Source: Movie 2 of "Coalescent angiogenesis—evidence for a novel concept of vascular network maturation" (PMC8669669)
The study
The authors repeatedly film the microvessels of the chick chorioallantoic membrane (CAM), the embryo's respiratory organ, for up to 33 h to follow how its vessel network changes. Embryos are grown outside the shell in dishes and imaged from about embryonic day 11 (Hamburger-Hamilton stage 36).

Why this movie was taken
It is a representative recording of the living CAM vasculature. It is transmitted-light intravital microscopy with no fluorescent marker; contrast comes from light absorption by haemoglobin in red blood cells. Single panel, round field on black. The supplement describes an arteriole about 30 µm wide and venules about 20, 40 and 80 µm wide, with a capillary bed; no label shows which vessel is which. The focus differs between the first and last frames. Frame interval and scale bar are not given for this file.

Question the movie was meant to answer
How are the larger vessels, their side branches and the capillary bed arranged, and how does blood move through them?

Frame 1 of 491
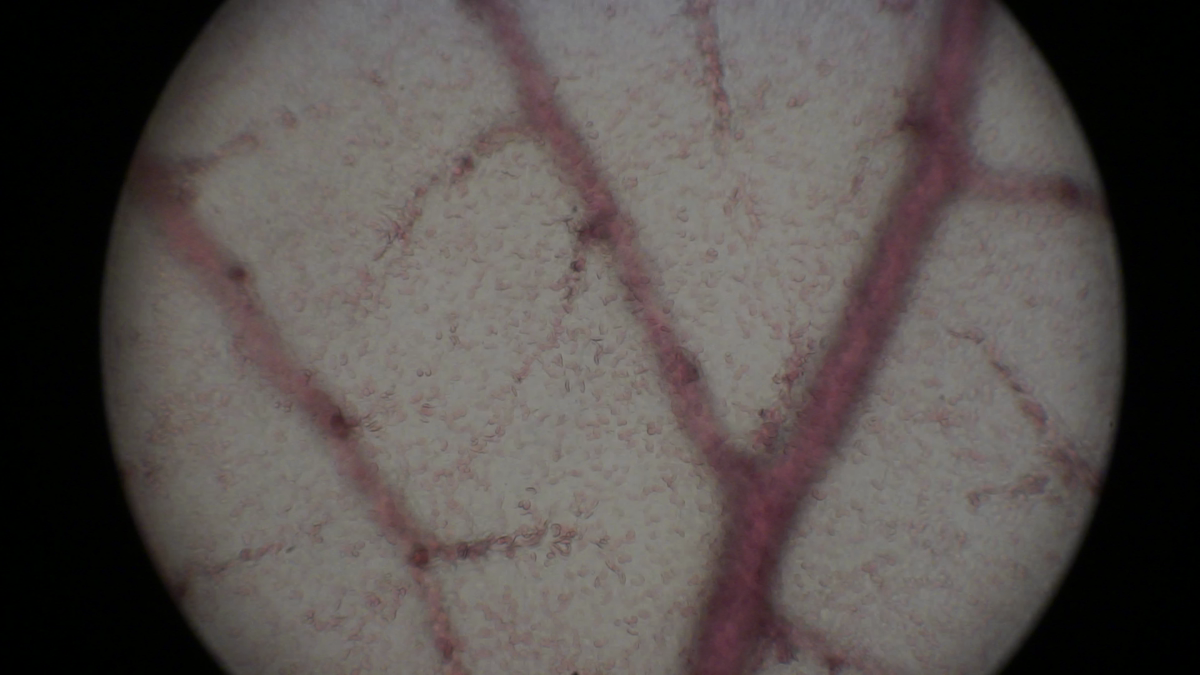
The chick chorioallantoic membrane works as the embryo's lung: arterioles bring oxygen-poor blood from the embryo, a dense, nearly flat capillary plexus spreads it beneath the respiratory surface, and venules return it oxygenated, so here the vein side carries the oxygen-rich blood. Haemoglobin in the red cells supplies the contrast, so the plasma and vessel walls are mostly inferred from where those cells lie.

The network is well filled. Two trunks join in a Y to form the widest vessel, and a separate, narrower vessel runs alongside. Blood in these trunks is so thick with red cells that it absorbs as a continuous column, whereas in the plexus between them the cells are spread out and can be seen singly, many of them oval or elongated, as expected for avian erythrocytes. Short side branches leave the trunks and dissolve into rows of cells, marking where larger vessels meet the capillaries. The dense spots at several branch points are probably short connections climbing from deeper trunks to the plexus, seen end-on; the trunks' soft edges beside sharper capillary cells fit that layering.

One frame cannot show flow direction, so the Y may be a venous confluence or an arterial split. The movement of red cells through these junctions should decide.

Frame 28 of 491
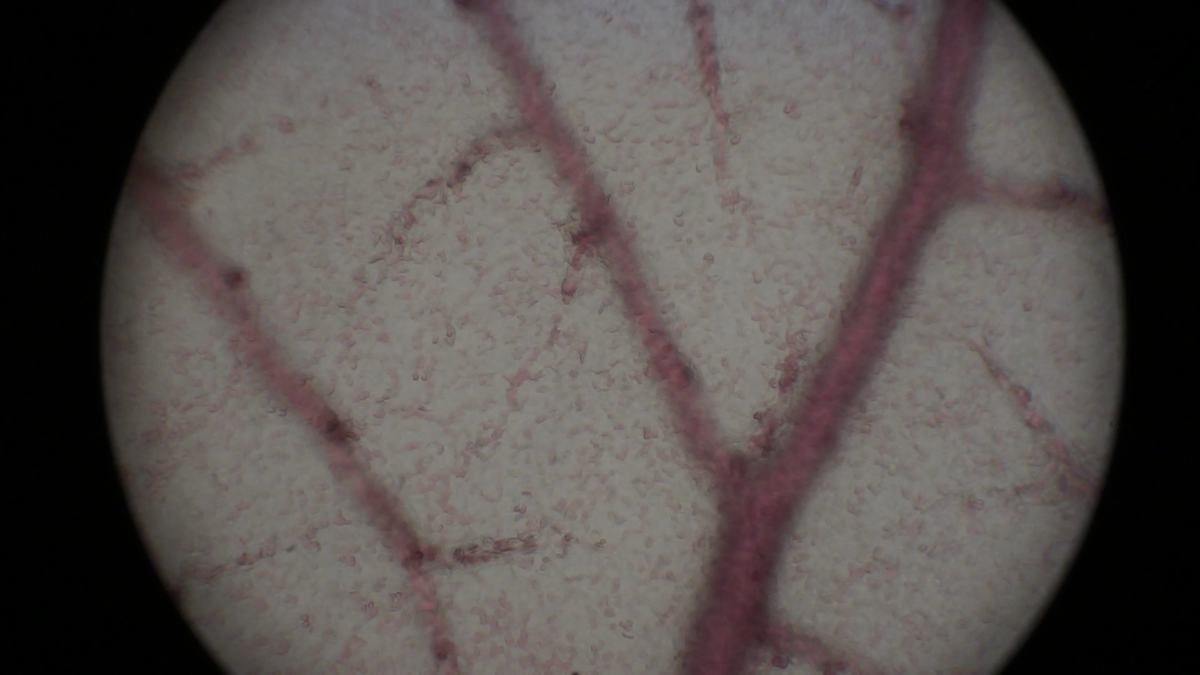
Blood moves one way through a network that keeps its shape, and the direction sorts the vessels. From frame to frame red cells run up the widest vessel, through the junction and on along the right arm, and they run outward along the side branches that leave the left arm and the crotch of the Y. The Y is therefore a split: this tree feeds the plexus, as an arteriole does. In the separate vessel the order is reversed. Its side branches carry cells out of the plexus into it, and the fine vessels between the arms and beyond the right arm also carry cells away from the plexus, so these collect blood as venules. In the CAM, arteries bring deoxygenated blood and the vein returns it oxygenated (PMC4568027), so oxygen should be gained between the two sets.

Cells in the collecting vessels advance less than one cell length per frame, so clusters can be followed; capillary cells creep more slowly. The left arm's own column is too blurred to read here, but its branches are fed from it.

The small branches alternate between packed and sparse stretches, probably plasma between irregularly arriving cells. Most dense spots persist at the same sites, which favours fixed connections over passing clumps.

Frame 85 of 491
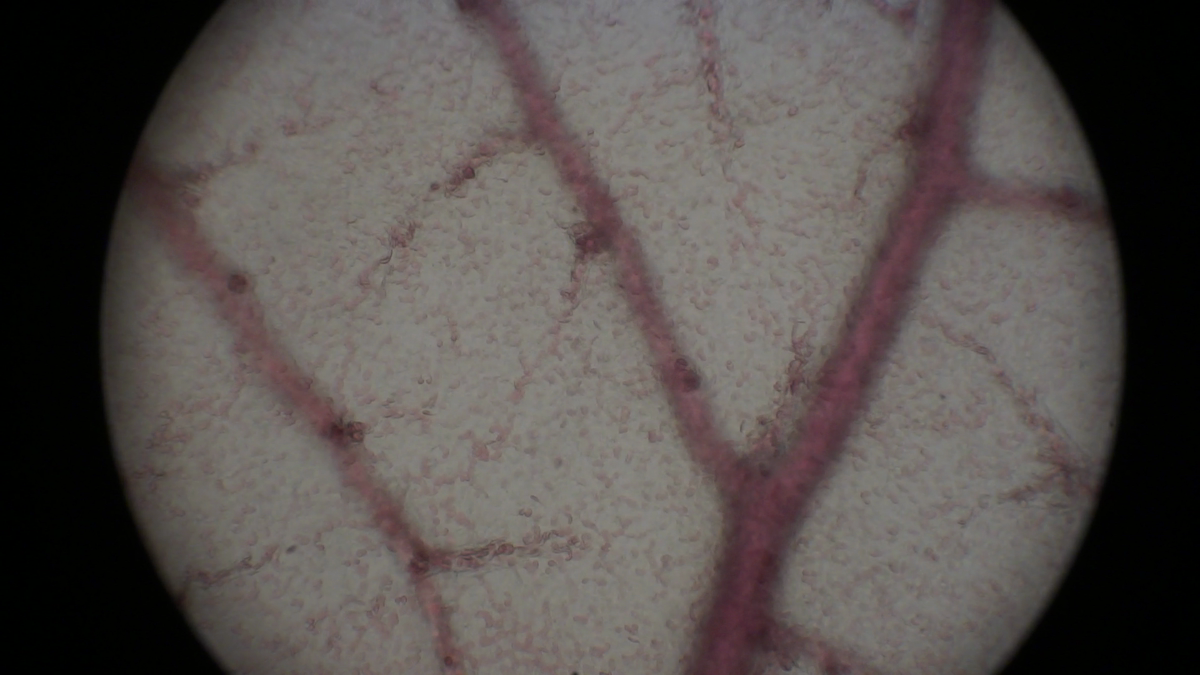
The network is in steady, directed perfusion, and flow in the feeding tree now shows a pulse: red cells in the trunk and right arm surge and slow again about every 22 frames, probably with the embryo's heartbeat. Trunks, junctions and branch origins stay put, so I see no growth, pruning or sustained diameter change. The short vessel in the crotch of the Y stays filled with crowded, rearranging cells that move from the junction into the plexus, so it is a persistent feeding route. The row below the left arm also carries cells outward, and its gaps travel with them, which supports uneven delivery of cells over closure.

The dense spots on the left arm and on the separate vessel resolve into tight clusters of individual cells at the same sites. Cells leave the left arm by its cluster, whereas beside the separate vessel they converge from the plexus onto its lower spot. This strengthens the idea of short risers, some delivering blood to the plexus and some draining it, where cells stack along the light path.

Side branches fray into single cells on both sides, but the movement separates them: the left arm's branches disperse cells and the separate vessel's side branch gathers them.

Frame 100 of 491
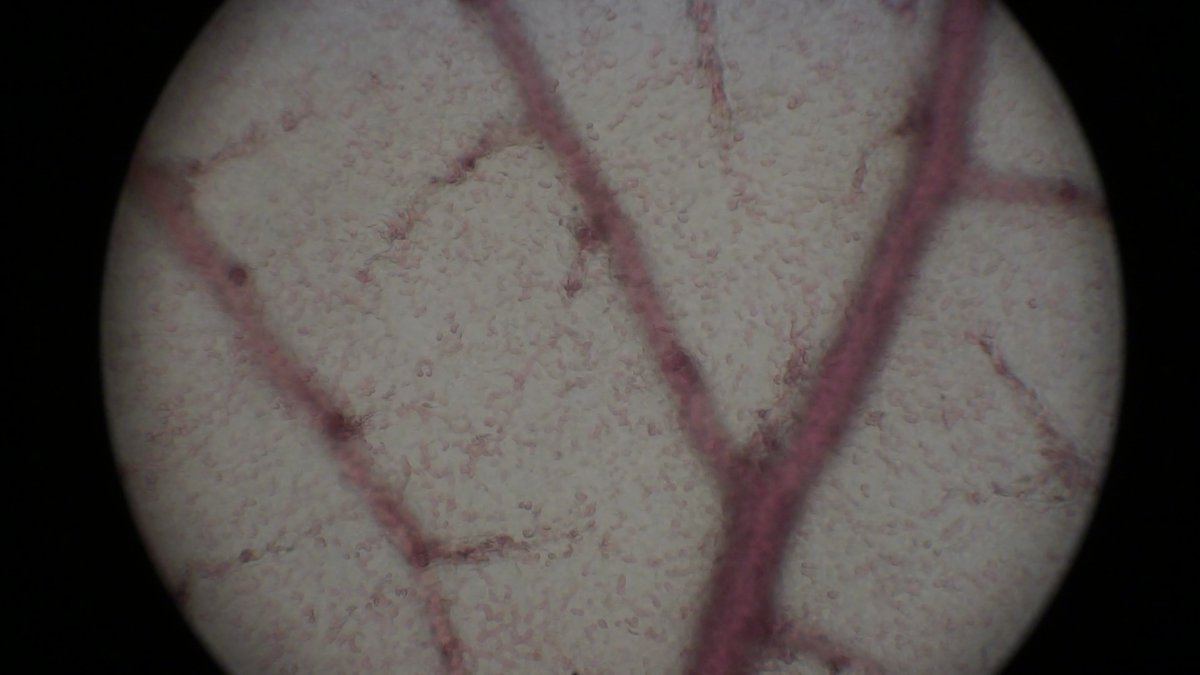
The arterial surge is dying away, so red cells in the feeding tree slow towards the next beat before picking up again, while the trunks and branch roots hold their positions. The row below the left arm of the Y reaches well into the plexus, then ends shorter. The collecting side branch of the separate vessel goes from a broad, crowded stream to a thinner one with sparse cells beyond. The fine collecting vessel beyond the right arm loses its faint inner end but stays densely filled farther along.

These branches do not fill or empty together, so the pulse alone is a poor explanation, although it changes the speed everywhere. More likely, red cells divide unevenly with plasma at each branching, as shown in artificial microvascular networks (PMC6941945), and the unevenness is carried on through the plexus to the collecting side. A narrow branch holds few cells at once, so chance arrivals show as gaps lasting only a few frames.

The dense spots keep their places, still consistent with risers; their weaker cell detail probably reflects focus. Flow directions are unchanged: out of the Y's branches and into the separate vessel.

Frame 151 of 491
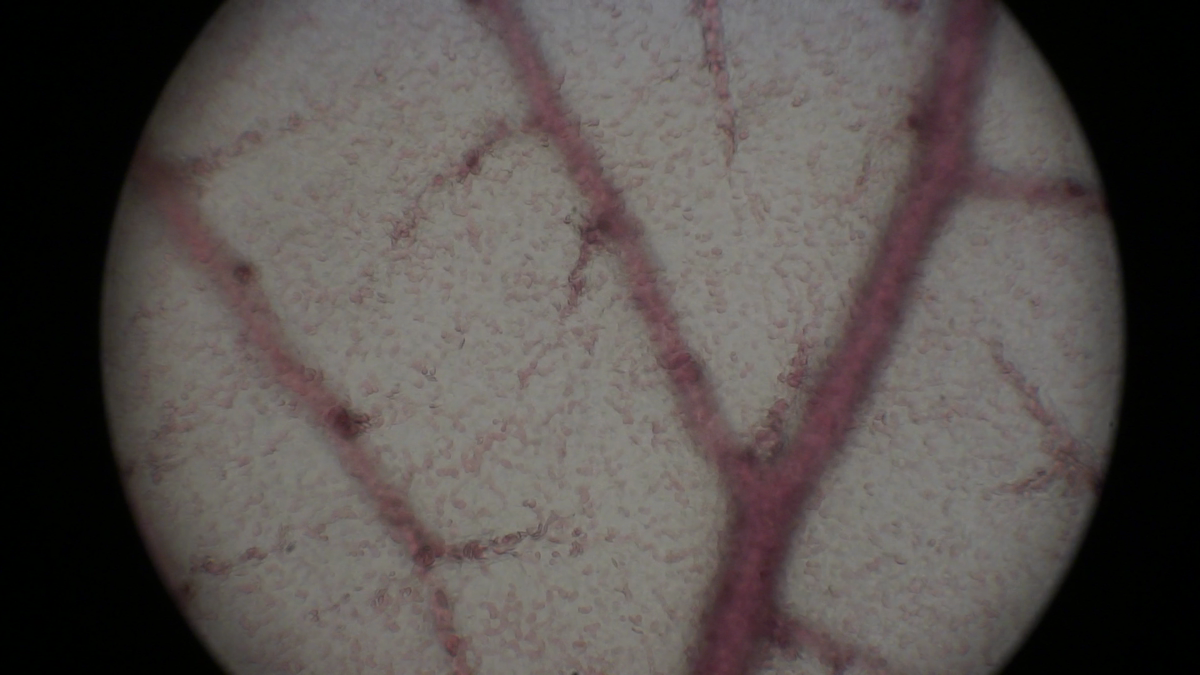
The feeding tree delivers two or three more pulses to the plexus without remodelling: trunks, junctions and branch roots persist while red cells pass along them. The crotch vessel shows this best. Cells leave the junction along it in clusters that join into a continuous stream, separate again, and end as a narrower file, yet its course does not change, so varying cell content explains the change in width better than wall movement.

The branches still vary independently. The short branch from the cluster on the left arm ends longer and more crowded with cells moving outward. The right arm's upper spot keeps a curved trail at first, then loses it for the rest of the interval, although a small group of cells stays farther out. This is a longer lapse than the brief gaps elsewhere, and again fits uneven partitioning of cells and plasma where branches leave the arterial arms.

Between these branches, slightly better focus shows cells spread across almost the whole plexus, as expected of the CAM's sheet-like exchange bed. It lies between feeding branches of the Y and the collecting branches of the separate vessel.

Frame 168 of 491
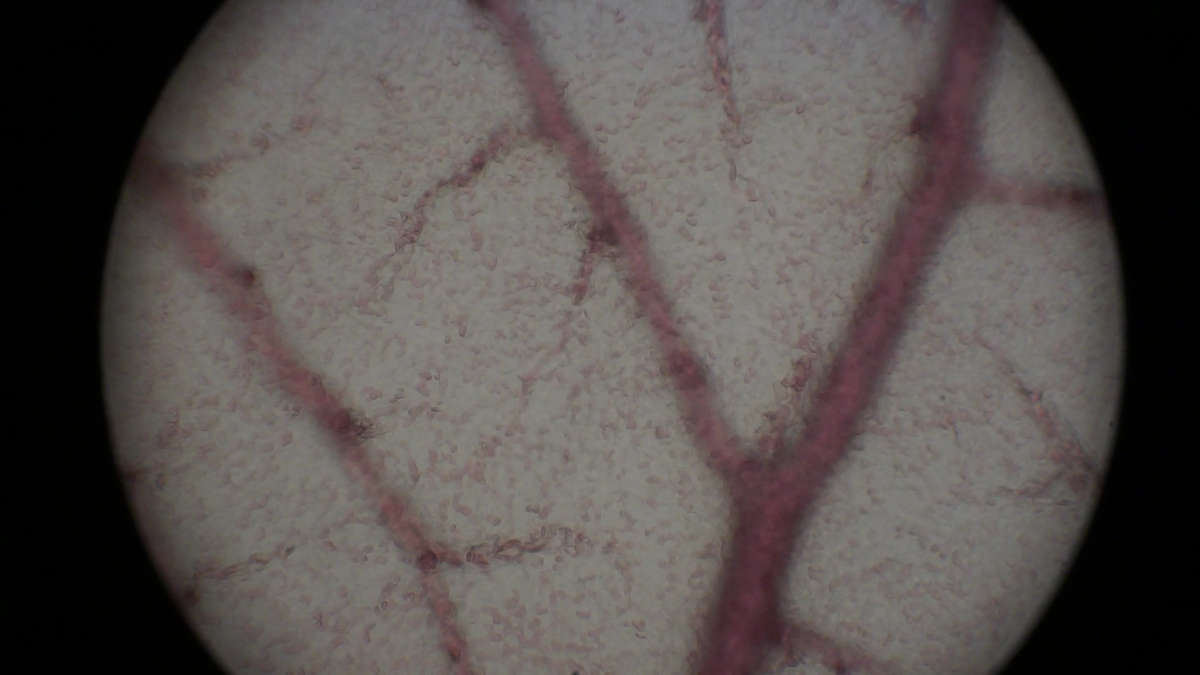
The next arterial pulse arrives: flow in the Y tree falls to a minimum and then climbs towards a peak, pushing red cells along routes that were already there. The row below the left arm closes its gaps and becomes a nearly continuous stream carrying cells deeper into the plexus. On the collecting side, the separate vessel's side branch gathers cells from farther away and shows loosely paired files around pale gaps, so it is probably wide enough for cells to travel side by side, with plasma between them.

Other routes do not follow suit. The crotch vessel keeps its course but ends with a paler, less crowded stream, and the fine collecting vessel beyond the right arm looks sparser. The pulse changes speed throughout the tree, so local division of cells and plasma still explains these unequal contents better than a change in overall flow. Focus may contribute to the paling.

The lower dense spot on the separate vessel alternates between compact and loose without leaving its site. Cells from the plexus run into it, so it behaves as a draining riser with varying cell content.

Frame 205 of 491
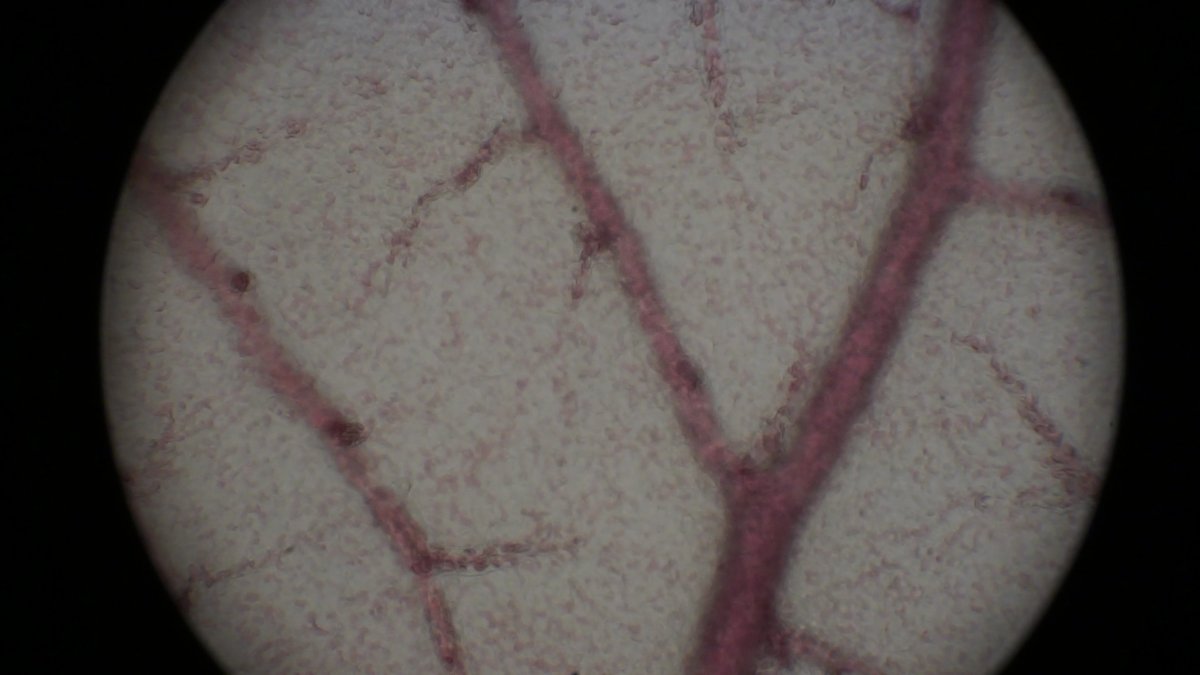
The feeding tree keeps distributing red cells through fixed routes, and one poorly supplied branch recovers. The right arm's upper spot, which had largely lost its trail, is faintly linked to the plexus partway through and again sends out a clear curved file of cells near the end of the interval. That route therefore stayed open and had been short of cells rather than pruned. The fine collecting vessel beyond the right arm is also traced more fully by cells on their way out of the plexus.

Meanwhile the branch from the left arm's cluster shortens, and the row below that arm thins into separate packed stretches. These opposite changes in neighbouring branches happen within the same arterial pulses, which again favours local partitioning of cells and plasma over a shift in overall flow. The crotch vessel alternates between two clusters and a joined stream on the same course.

The plexus cells now look softer while cell texture shows in the left arm and separate vessel, probably because focus lies deeper, which supports trunks running beneath the plexus. With its column clearer, the left arm can be read directly: its cells run away from the junction, as in the right arm. Trunk widths hold, so nothing suggests constriction.

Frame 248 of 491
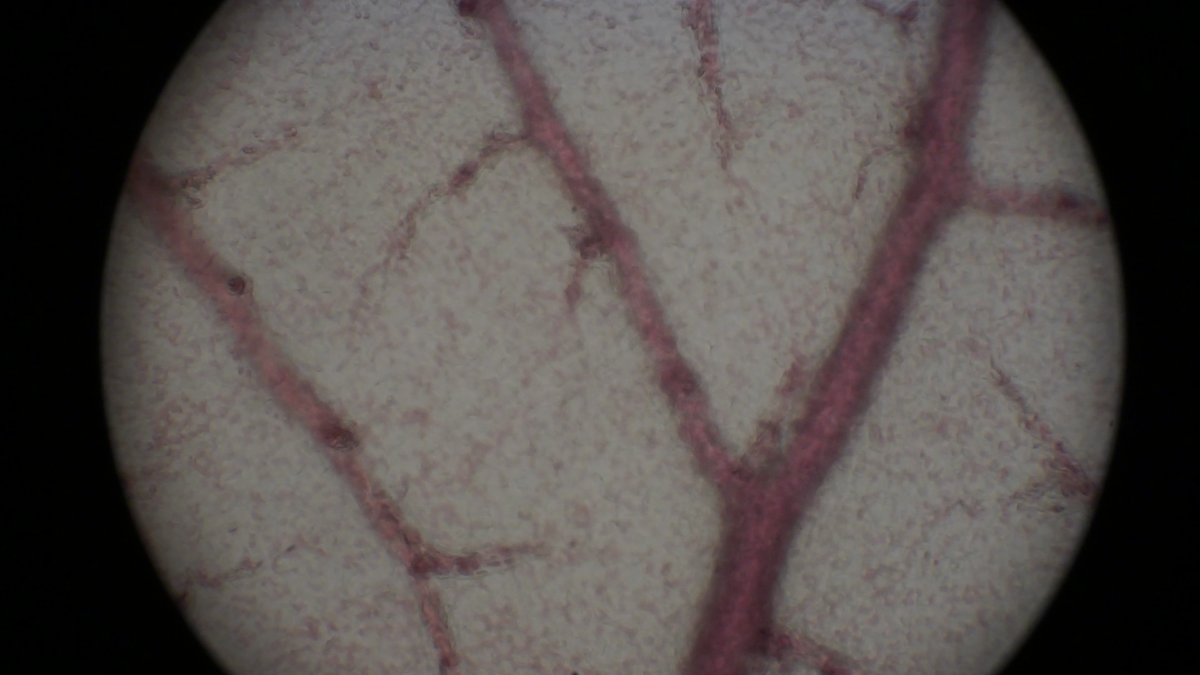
The arterial pulse is now plain. Red cells in the trunk and both arms of the Y speed up quickly, to nearly three times their slowest pace, and slow more gradually, twice in this interval, as expected after each heartbeat. The separate vessel and the fine vessel between the arms swing much less and peak a few frames later. A damped, delayed pulse is what blood should show after crossing the capillary plexus, and it supports the Y as the arterial side and the separate vessel as a venule.

The arrangement is unchanged. The row of cells that meets the outer end of the fine vessel beyond the right arm was there from the start; it runs with that vessel towards a shared outlet, so both drain the plexus, and its density rises and falls as cells arrive. The fine vessel between the arms is traced back to single cells deeper in the plexus, which shows a collecting vessel beginning as a capillary file. The right arm's upper spot keeps sending out its thin, curved trail.

The row below the left arm narrows and the separate vessel's side branch loses its far cells, although softer plexus focus may exaggerate both. Trunk calibre does not change with the pulse or over the interval.

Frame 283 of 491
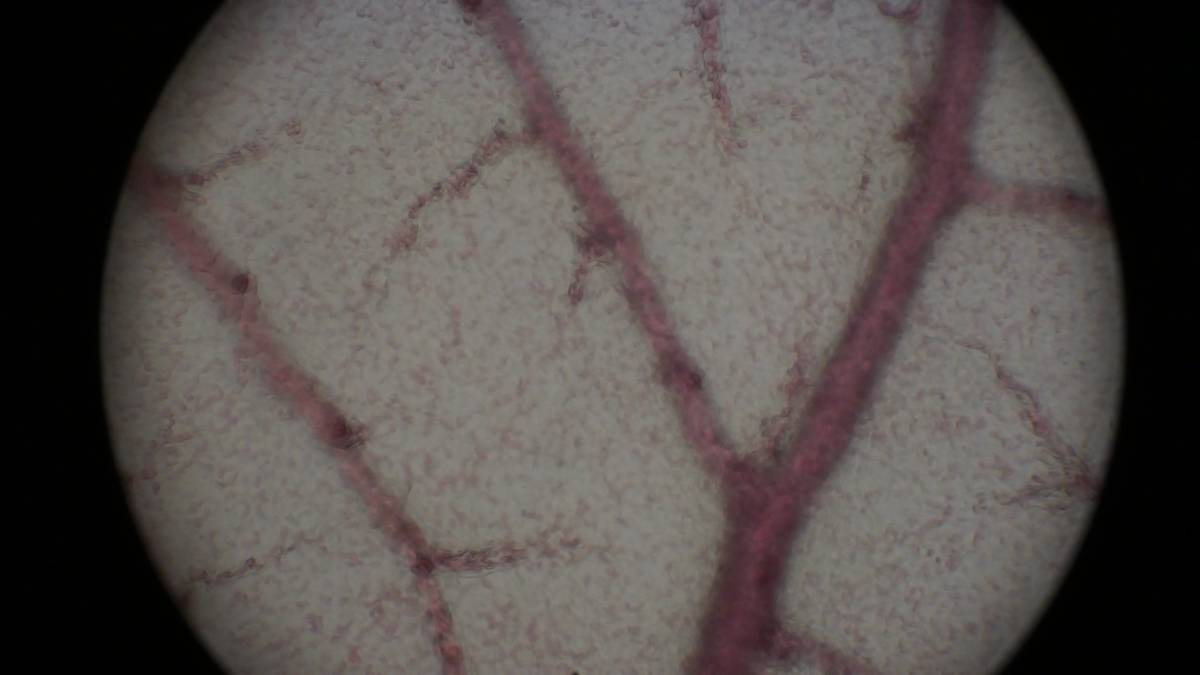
The plexus receives two more pulses of red cells through the same branches and drains through the same collectors, and the clearest gain is in the separate vessel's side branch. Its stream is gathered from farther out and ends as a broad, loosely packed band with pale gaps between cells, probably plasma between neighbouring files. The crotch vessel's two clusters join early into one stream running out from the junction, which later loosens into separable cells on the same course.

The right arm's upper spot loses its curved trail by the middle of the interval, leaving only a few isolated cells farther out, so its recovered supply was again temporary. The row that joins the fine vessel beyond that arm weakens and returns, as expected of a collecting route with variable cell content, and a faint thread now traces that vessel back into the plexus.

By the end plexus cells are crisper and the trunks softer, the reverse of the earlier focus shift, which further supports trunks lying at a different depth, probably beneath the plexus. Sharper focus may exaggerate the apparent branch extension. Trunk layout and calibre are unchanged.

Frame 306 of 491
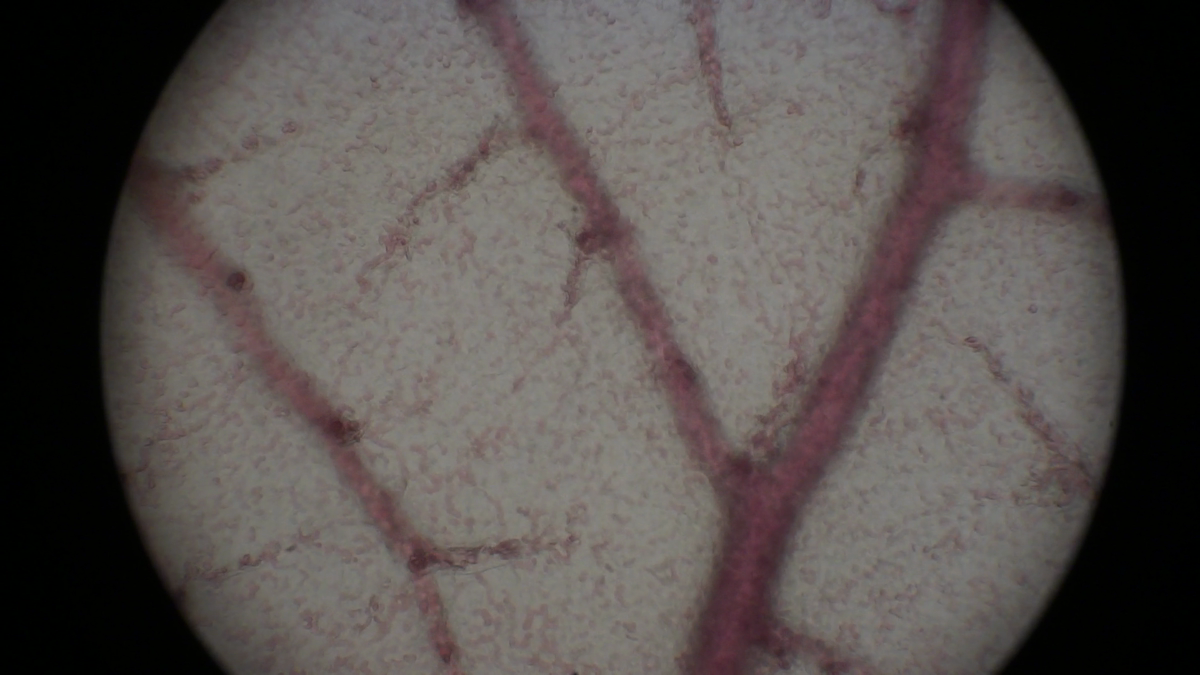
The left arm supplies the row below it unevenly, and the clearest change is at that row's curved root. It is pale early in the interval, fills with cells near an arterial pulse, then becomes sparse again by the end, while the far stretch stays populated and reaches slightly deeper into the plexus. Cells in this row move outward from the arm, so a packed stretch has travelled on and a stretch richer in plasma has followed it. Closure would not leave the same route filling and emptying within about ten frames.

The separate vessel's side branch, which collects from the plexus, thins from a broad band to a narrower stream with small clusters, and the second row draining beyond the right arm breaks into scattered cells. The crotch vessel's cells repeatedly regroup on the same course. Since the plexus cells stay resolved, these look like real changes in cell content, still consistent with uneven division of cells and plasma upstream. Trunk layout and calibre are unchanged.

